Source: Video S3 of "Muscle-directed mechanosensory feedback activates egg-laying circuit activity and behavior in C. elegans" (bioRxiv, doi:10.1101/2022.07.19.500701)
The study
The authors inject buffer into the gonad of immobilised adult C. elegans hermaphrodites to mimic the pressure and stretch of egg accumulation, and record calcium in the cells of the egg-laying circuit and any egg release.

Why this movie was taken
It records the uv1 neuroendocrine cells, one of several cell types imaged in turn. The animal is wild type for egg laying (reporter strain in a lite-1 lin-15 background), in halocarbon oil on an agarose pad. GCaMP5 (calcium) and mCherry (reference) are expressed from the tdc-1 promoter, bright in uv1 and dim in RIM neurons. The GCaMP5/mCherry ratio is overlaid on brightfield: blue low, red high calcium. Single panel; red trace, uv1 calcium; white bar, the 3 s injection pulse; a triangle is the mark for egg release. The injection needle is inserted into the gonad. Recorded at 20 frames per second, 20x objective; playback speed and scale not stated.

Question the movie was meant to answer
Does uv1 calcium change around a gonad injection, and if so when, relative to the pulse and to any egg release?

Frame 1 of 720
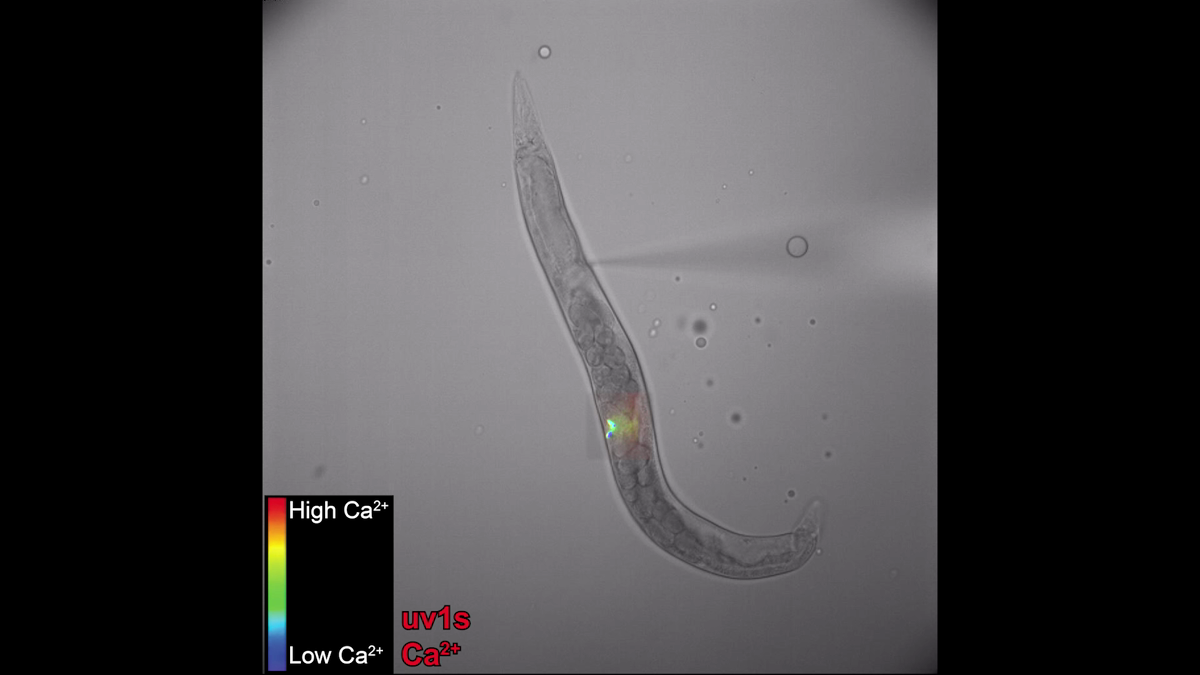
The egg-laying system of an adult hermaphrodite is loaded and at rest. Rounded, packed embryos fill the uterus on both sides of the mid-body vulva, where the uv1 cells sit. The four uv1 cells are neuroendocrine cells at the junction between uterus and vulva, beside the opening each egg must pass through.

From other work, HSN neurons promote laying, VC neurons are active as the vulva opens, and vulval muscles contract to expel eggs. The uv1 cells release tyramine and inhibitory neuropeptides that restrain HSN. They are thought to be activated when a passing egg deforms them, giving feedback that could help end a bout of laying.

The needle tip is in the gonad, well away from the vulva, so a pulse should raise internal pressure and stretch the uterus. The test is whether uv1 calcium follows that stretch itself, or rises only when the vulva opens or an egg passes.

For now, the compact, bright uv1 cells at the ventral body wall have mostly low to moderate GCaMP5/mCherry ratios, consistent with a quiet baseline. The higher ratio in the hazy tissue around them is probably weak background or gut autofluorescence, not uv1 activity. No pulse, trace or egg-release mark has appeared, and no egg lies outside the vulva.

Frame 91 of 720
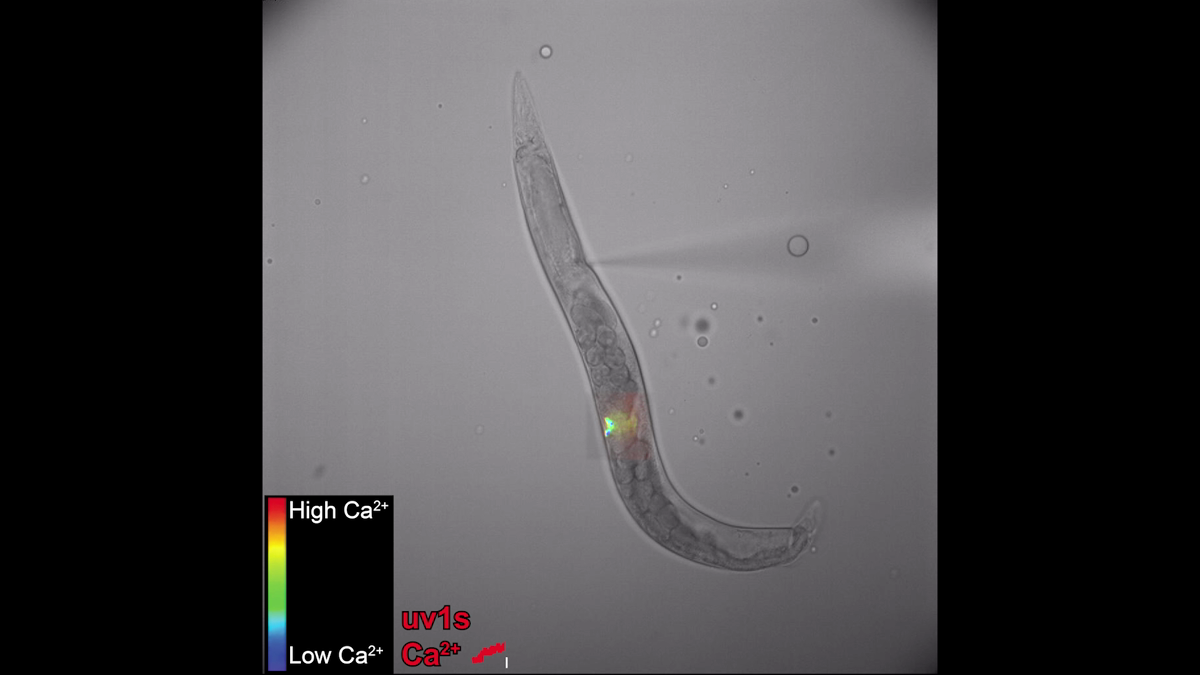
The uv1 cells drift upward in calcium before any pressure is applied, so this early change cannot be a response to the injection. Their GCaMP5/mCherry trace climbs in small steps from its start and begins to level off, and only then does the white bar start, marking the beginning of the pulse. In the cells themselves the ratio still sits mostly in the low to moderate range, so this is a shifting baseline rather than a strong transient, and the trace has no scale to size it.

Slow spontaneous activity, or mild stretch from the inserted needle, could explain the drift. The posterior body also shifts slowly over this interval, so movement or focus may contribute to the ratio change.

The vulva shows no clear opening, the embryos remain inside, and no release is marked. Any injection response must now stand out above this rising baseline, and the pulse has barely begun.

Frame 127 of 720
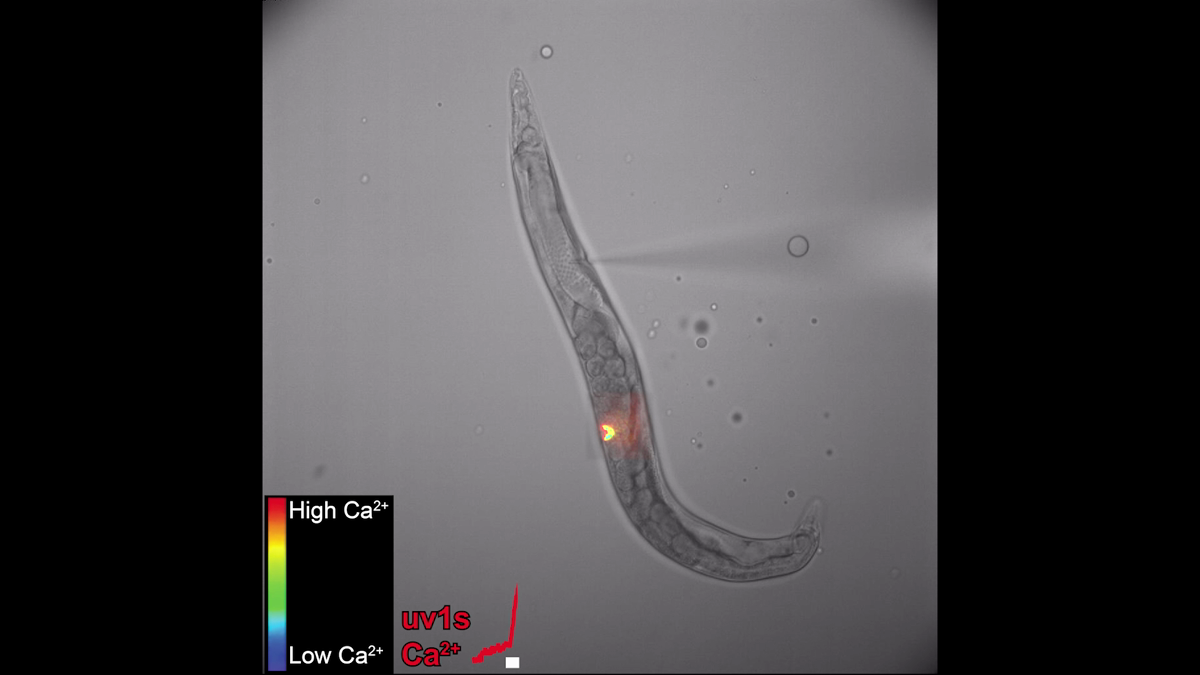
The uv1 cells now respond to the injection with a steep calcium rise, and it begins while eggs are still held inside. Their GCaMP5/mCherry trace stays near its drifting baseline for the first quarter of the pulse, about 0.7-0.8 s, then climbs sharply and is still rising with the bar still extending. The cells shift from low-to-moderate to high ratios, far beyond the earlier drift.

Tissue movement comes first. The gonad arm beside the needle distends almost at once and pushes the packed embryos toward the vulva, and by about half a second the tissue next to the vulva and the uv1 cells themselves have shifted the same way. Pressure therefore reaches uv1 before the steep rise, and the remaining delay may be calcium entry and sensor kinetics, or the time for a load to build. Vulval muscle contraction pulling on uv1 is another possibility.

No egg has emerged and no release is marked, so completed egg passage is not needed to start this response. The haze close to the cells rises too and is probably out-of-focus uv1 light, while the dorsal gut signal stays high as before. That argues against a general focus shift, though the displacement of uv1 may still add to the rise.

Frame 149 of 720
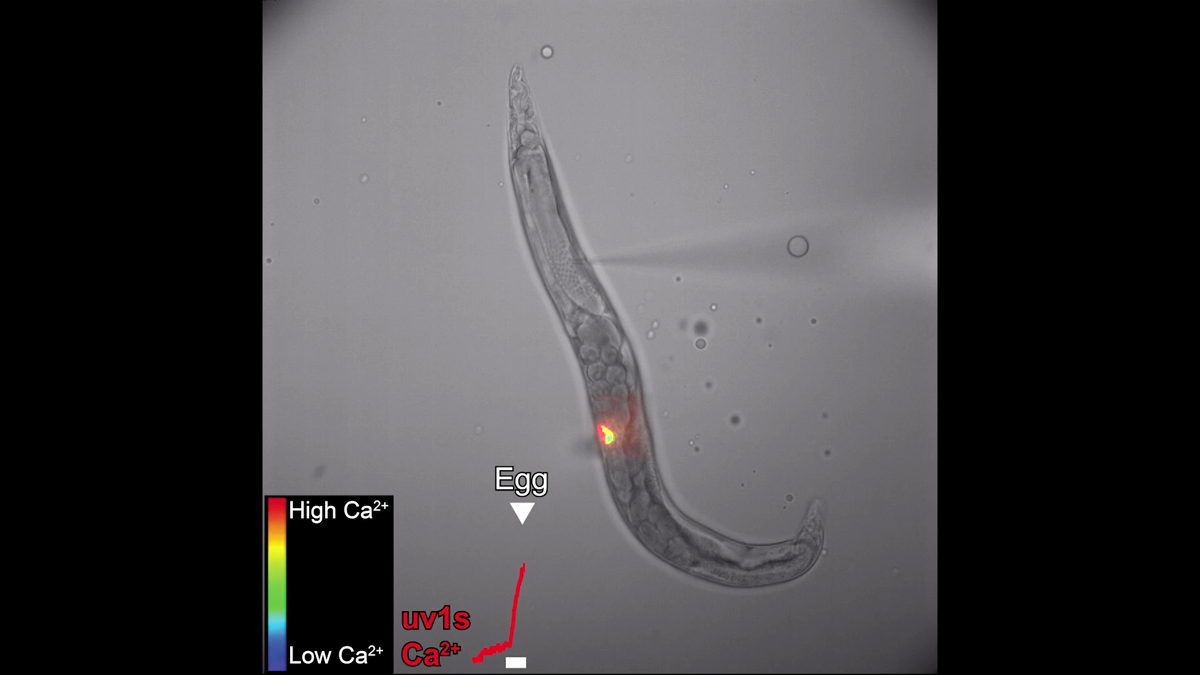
The vulva now lets an egg out, and uv1 calcium was already high when it did. The release mark appears just as a dark, blurred body shows outside the vulva, absent moments earlier, so expulsion is abrupt. It comes about 2.4 s into the 3 s pulse, and about 1.7 s after the steep uv1 rise began. In behaving animals uv1 transients begin with release or only slightly before it (PMC5142809), so this rise is early.

Before that, the gonad arm at the needle, recognisable by its lattice of germ cells, swells into a rounded lobe that presses on the embryos, and these shift further toward the vulva, so pressure has probably reached the egg chamber. The uv1 GCaMP5/mCherry trace keeps climbing through this but has been slowing, with no fresh jump at release so far. Passage therefore cannot have triggered the rise, though it could still prolong or enlarge it.

The uv1 cells also begin to change from an open crescent to a more irregular outline as the egg emerges, probably pushed aside by the egg and opening vulva. Stretch remains a plausible early trigger, but vulval muscle contraction or an egg pressing from inside could also have deformed uv1 beforehand.

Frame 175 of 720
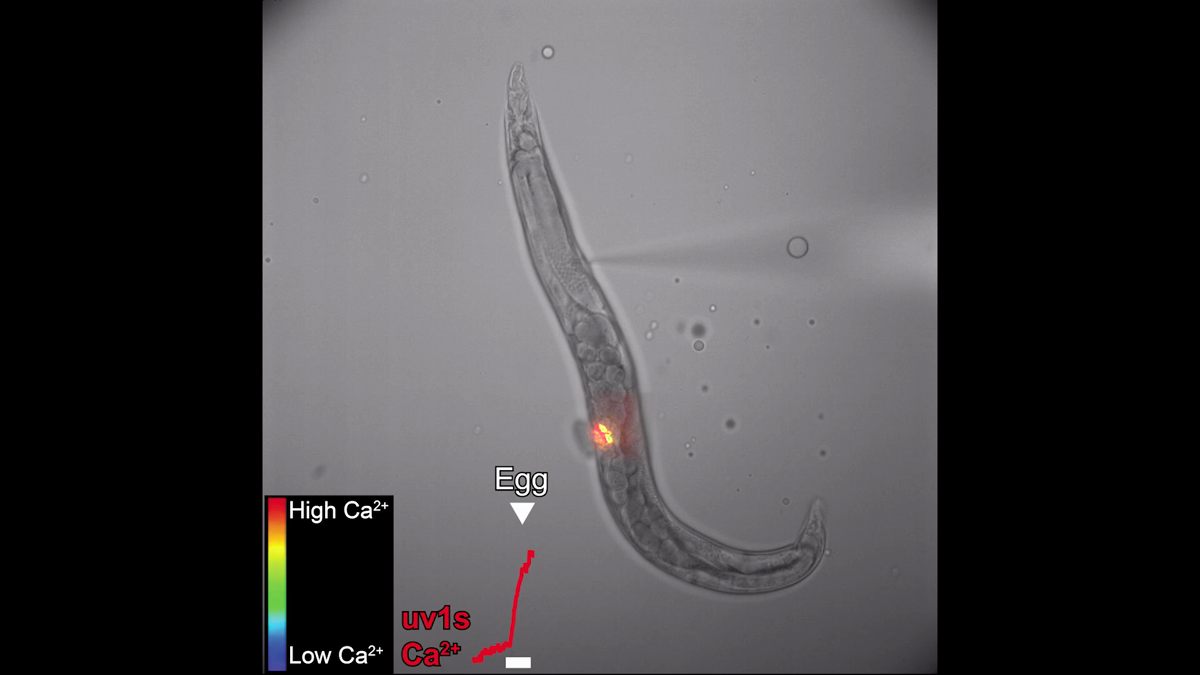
The uv1 cells stay strongly active after the egg has left, and their calcium takes a further, smaller step up. The GCaMP5/mCherry trace slows around the release mark, jumps again about 0.4 s later by roughly a seventh of the whole rise, then levels off. Most of the rise still came before release, so egg passage did not start it but may have added to it, perhaps by deforming uv1 as the egg squeezed through. Continued pressure or vulval muscle contraction could do the same, because the pulse is still running when the step begins, and movement or focus may contribute to so abrupt a step.

The pulse ends during this interval, with uv1 still high just after. The completed bar places release about four-fifths of the way through the pulse.

The uv1 signal becomes patchier, with little low-ratio area left: the crescent splits into a slanting pair of patches as the egg comes out and swings alongside the vulva, probably as the surrounding tissue resettles. The egg rests against the vulva and no second release is marked. Sustained uv1 calcium could support release of inhibitory transmitters, but neither that nor HSN activity is measured here.

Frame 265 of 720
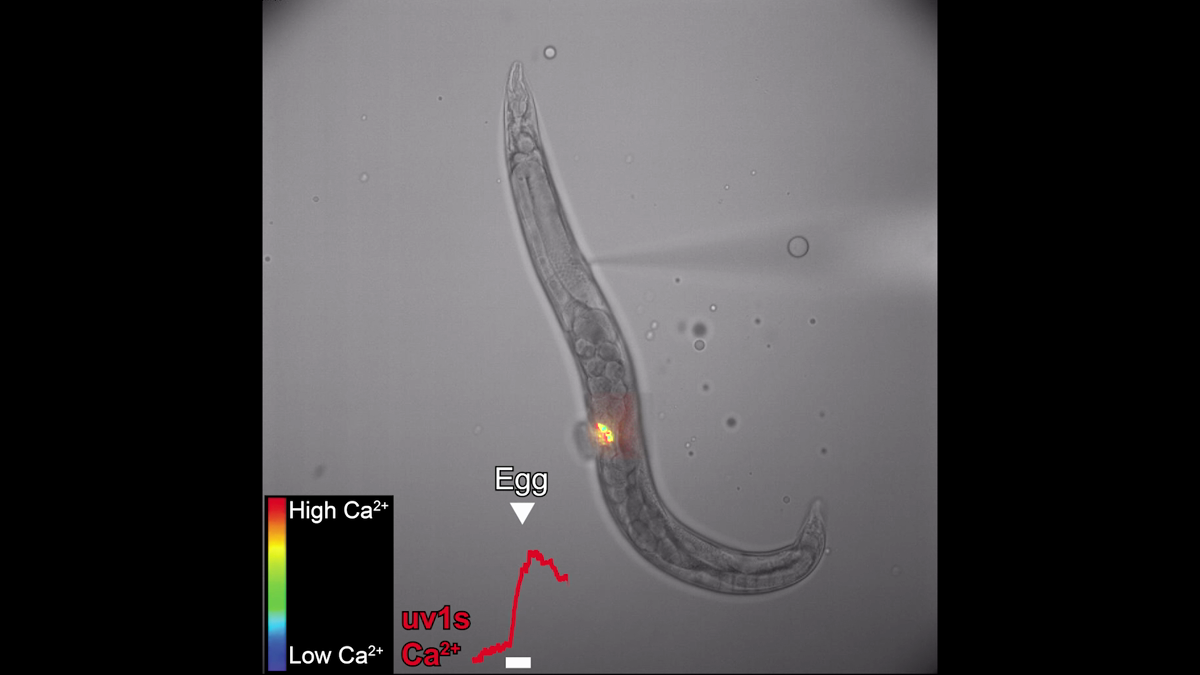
The uv1 cells begin to recover once the pulse is over, but only partly. Their GCaMP5/mCherry trace peaks around the end of the pulse, holds for about 1 s, then declines in uneven steps. About 4 s after the pulse it has lost a little over a quarter of its rise, far slower than the steep climb. Lower-ratio patches reappear within the cells and the haze close around them falls as well, probably because it is out-of-focus uv1 light, while the more distant dorsal gut signal stays high. A fall in uv1 calcium is therefore likelier than an overall shift in focus.

Removing the drive probably lets pumps and exchangers clear calcium. GCaMP5 unbinding adds some lag, but so slow a fall suggests continued calcium entry or slow clearance. The embryos pushed toward the vulva spring back only about a third of the way, within some 2 s, and then stay displaced, so injected fluid may still be stretching the uterus. The expelled egg, resting against the vulva, may also still press on it.

No second egg is marked and embryos remain inside. That fits uv1 restraining further laying, but equally fits the pressure having partly eased.

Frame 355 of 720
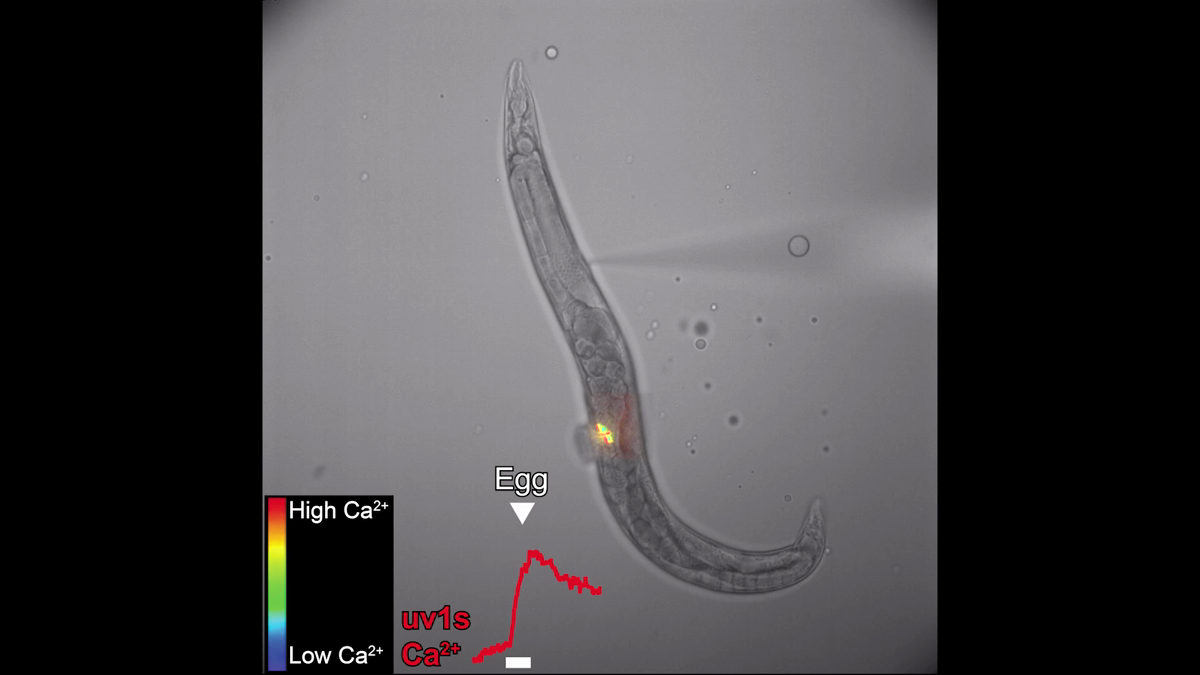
The uv1 cells keep recovering, but more slowly, so their calcium stays well above its pre-pulse level. Using the 3 s bar as a ruler, the GCaMP5/mCherry trace loses only about half as much over these roughly 4 s as in the first 4 s after the pulse. About 8 s after the pulse ended, more than half the rise remains. Low- and high-ratio patches still sit side by side in the cells, and the small jagged dips along the trace look like noise rather than new transients.

A fast early fall followed by a slow tail suggests that some drive ended with the pulse while another persists. GCaMP5 unbinding alone should be too quick to explain the tail. Retained fluid stretching the uterus or the egg still lying against the vulva could sustain calcium entry, and slow clearance could produce the same curve.

The packed embryos barely move and no second release is marked, so sustained uv1 calcium accompanies quiet laying here, without showing that it causes it.

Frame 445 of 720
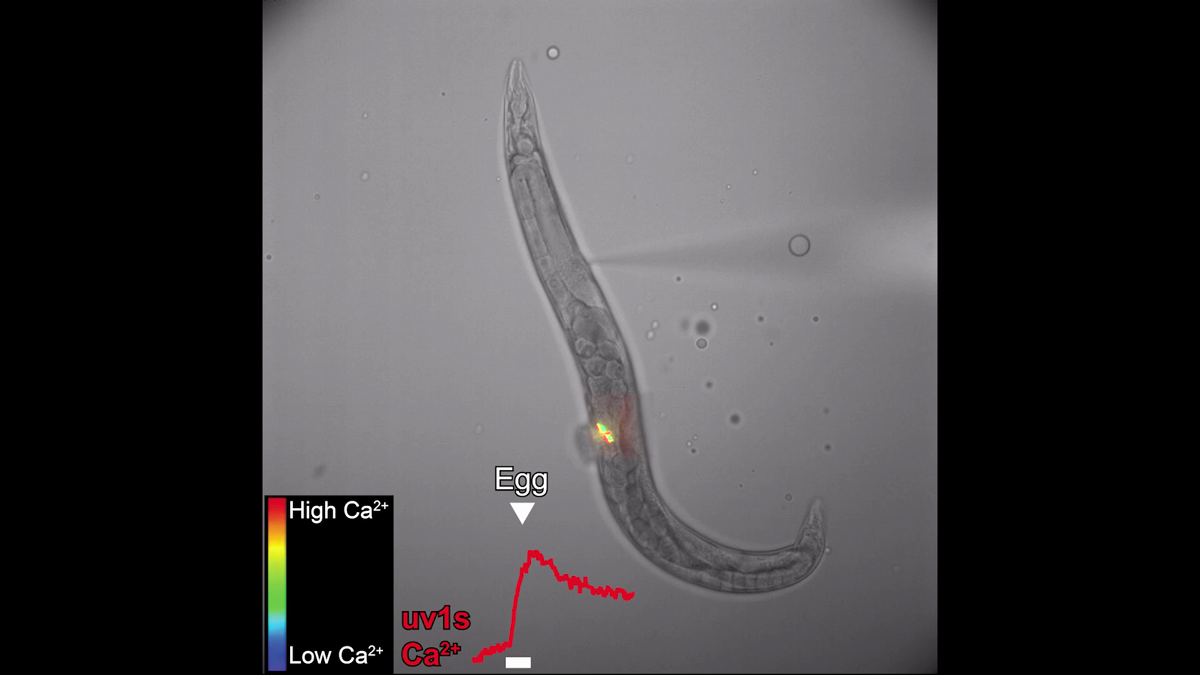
The uv1 cells have almost stopped recovering and their calcium is settling onto a raised plateau. By the bar's 3 s scale, the GCaMP5/mCherry trace slips only slightly over these roughly 4 s, little more than its own jitter. About 12 s after the pulse ended, nearly three-fifths of the rise remains. The cells keep the same mix of middle- and high-ratio patches, with no fresh transient.

This flattening favours influx and clearance coming into balance over calcium simply draining away, though a very slow clearance phase could look similar. The egg still rests against the vulva and injected fluid may still distend the uterus, so a lasting mechanical load is possible. The uv1 cells also changed position and shape at release, so part of the offset could be a change in focus.

The embryos stay in place and no second release is marked, so raised uv1 calcium alone is not accompanied by more laying.

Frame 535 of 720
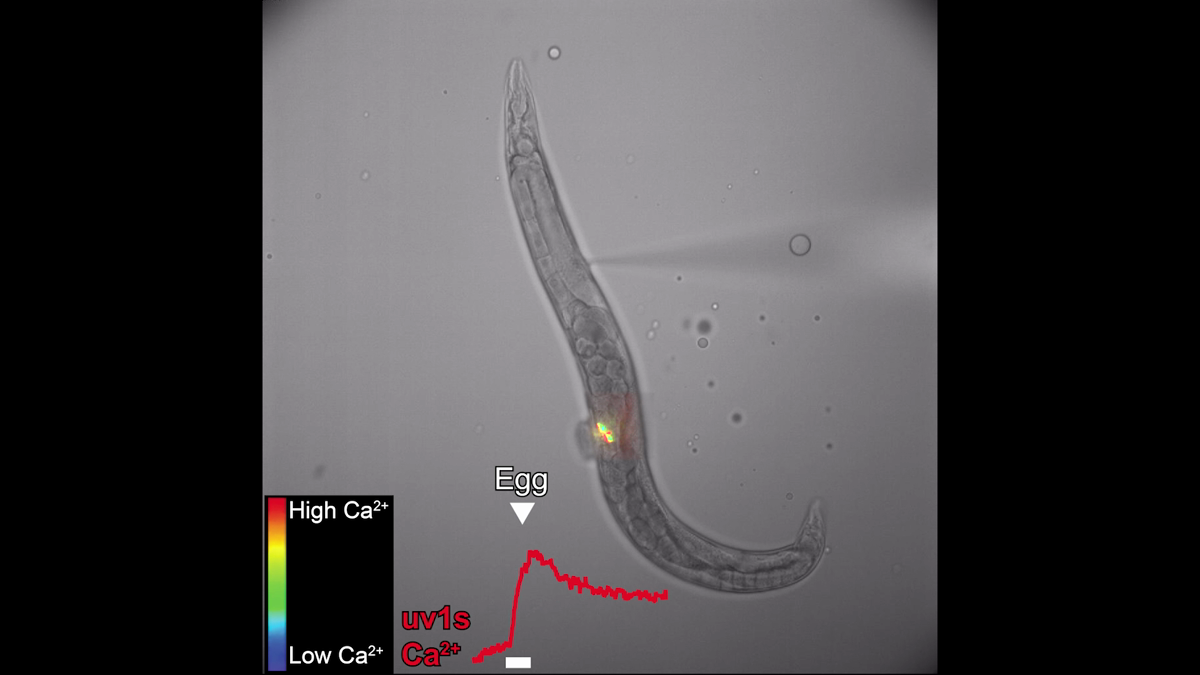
The uv1 cells hold their raised plateau, with no clear new transient. By the bar's 3 s scale, their GCaMP5/mCherry trace stays almost level for another 4 s, changing by no more than its jitter. About 16 s after the pulse ended, a little over half the rise remains, and the cells keep their mix of middle and high ratios.

A plateau this flat strengthens the case for calcium influx balancing clearance, although very slow clearance is not excluded. The egg still lies against the vulva and the packed embryos scarcely move, so a steady mechanical load could be sustaining entry. A lasting focus offset from the shift in uv1 at release remains possible too, because the ratio never returned to baseline.

No second release is marked. The uv1 response therefore outlasts both the pulse and the single laying event, as a lasting feedback signal might, but transmitter release is not measured here.

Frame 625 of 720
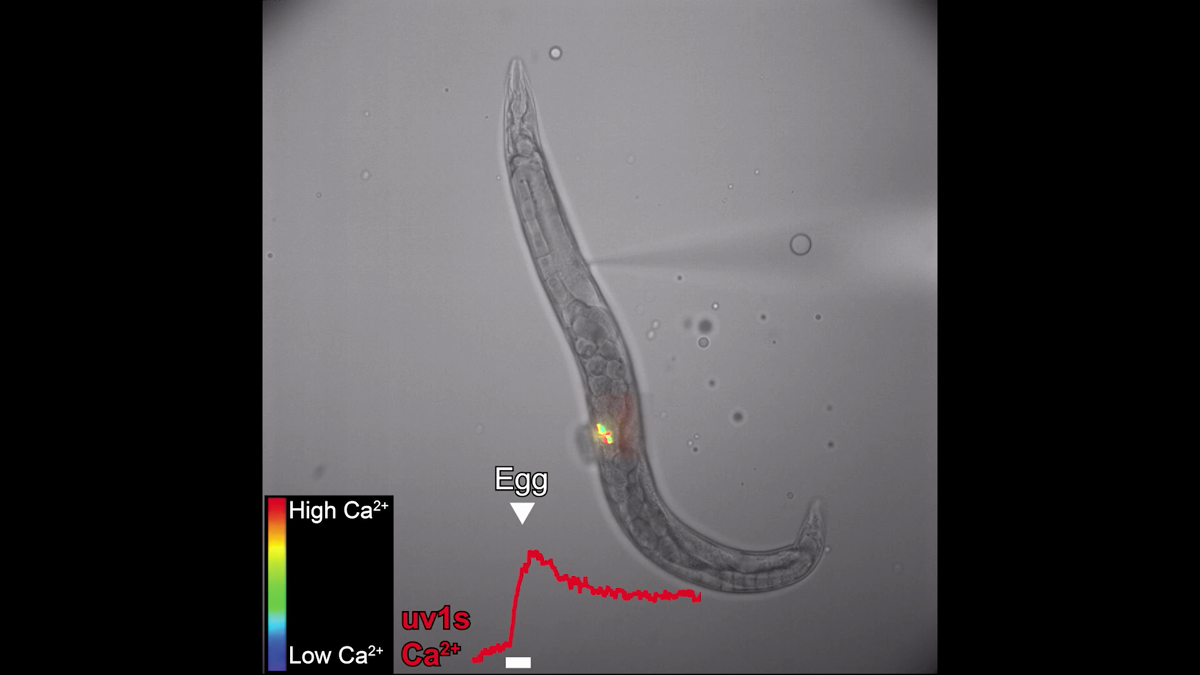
The uv1 cells stay on the same raised plateau, with a little over half the injection-evoked rise still present some 20 s after the pulse ended. Their GCaMP5/mCherry trace has now run level for roughly 8 s by the bar's 3 s scale, and the small dip at its end is no larger than its jitter. The cells keep their mix of middle and high ratios.

Simple slow clearance becomes harder to defend, since the calcium should have kept falling. Steady influx, probably from a lasting mechanical load, fits better. A third option is that the upward drift seen before the pulse continues and masks further recovery, whether it comes from uv1 itself or from mCherry bleaching faster than GCaMP5. A focus offset also remains possible.

The expelled egg still rests against the vulva, the packed embryos hold their places and no second release is marked, so the egg-laying system stays quiet while uv1 calcium remains raised.

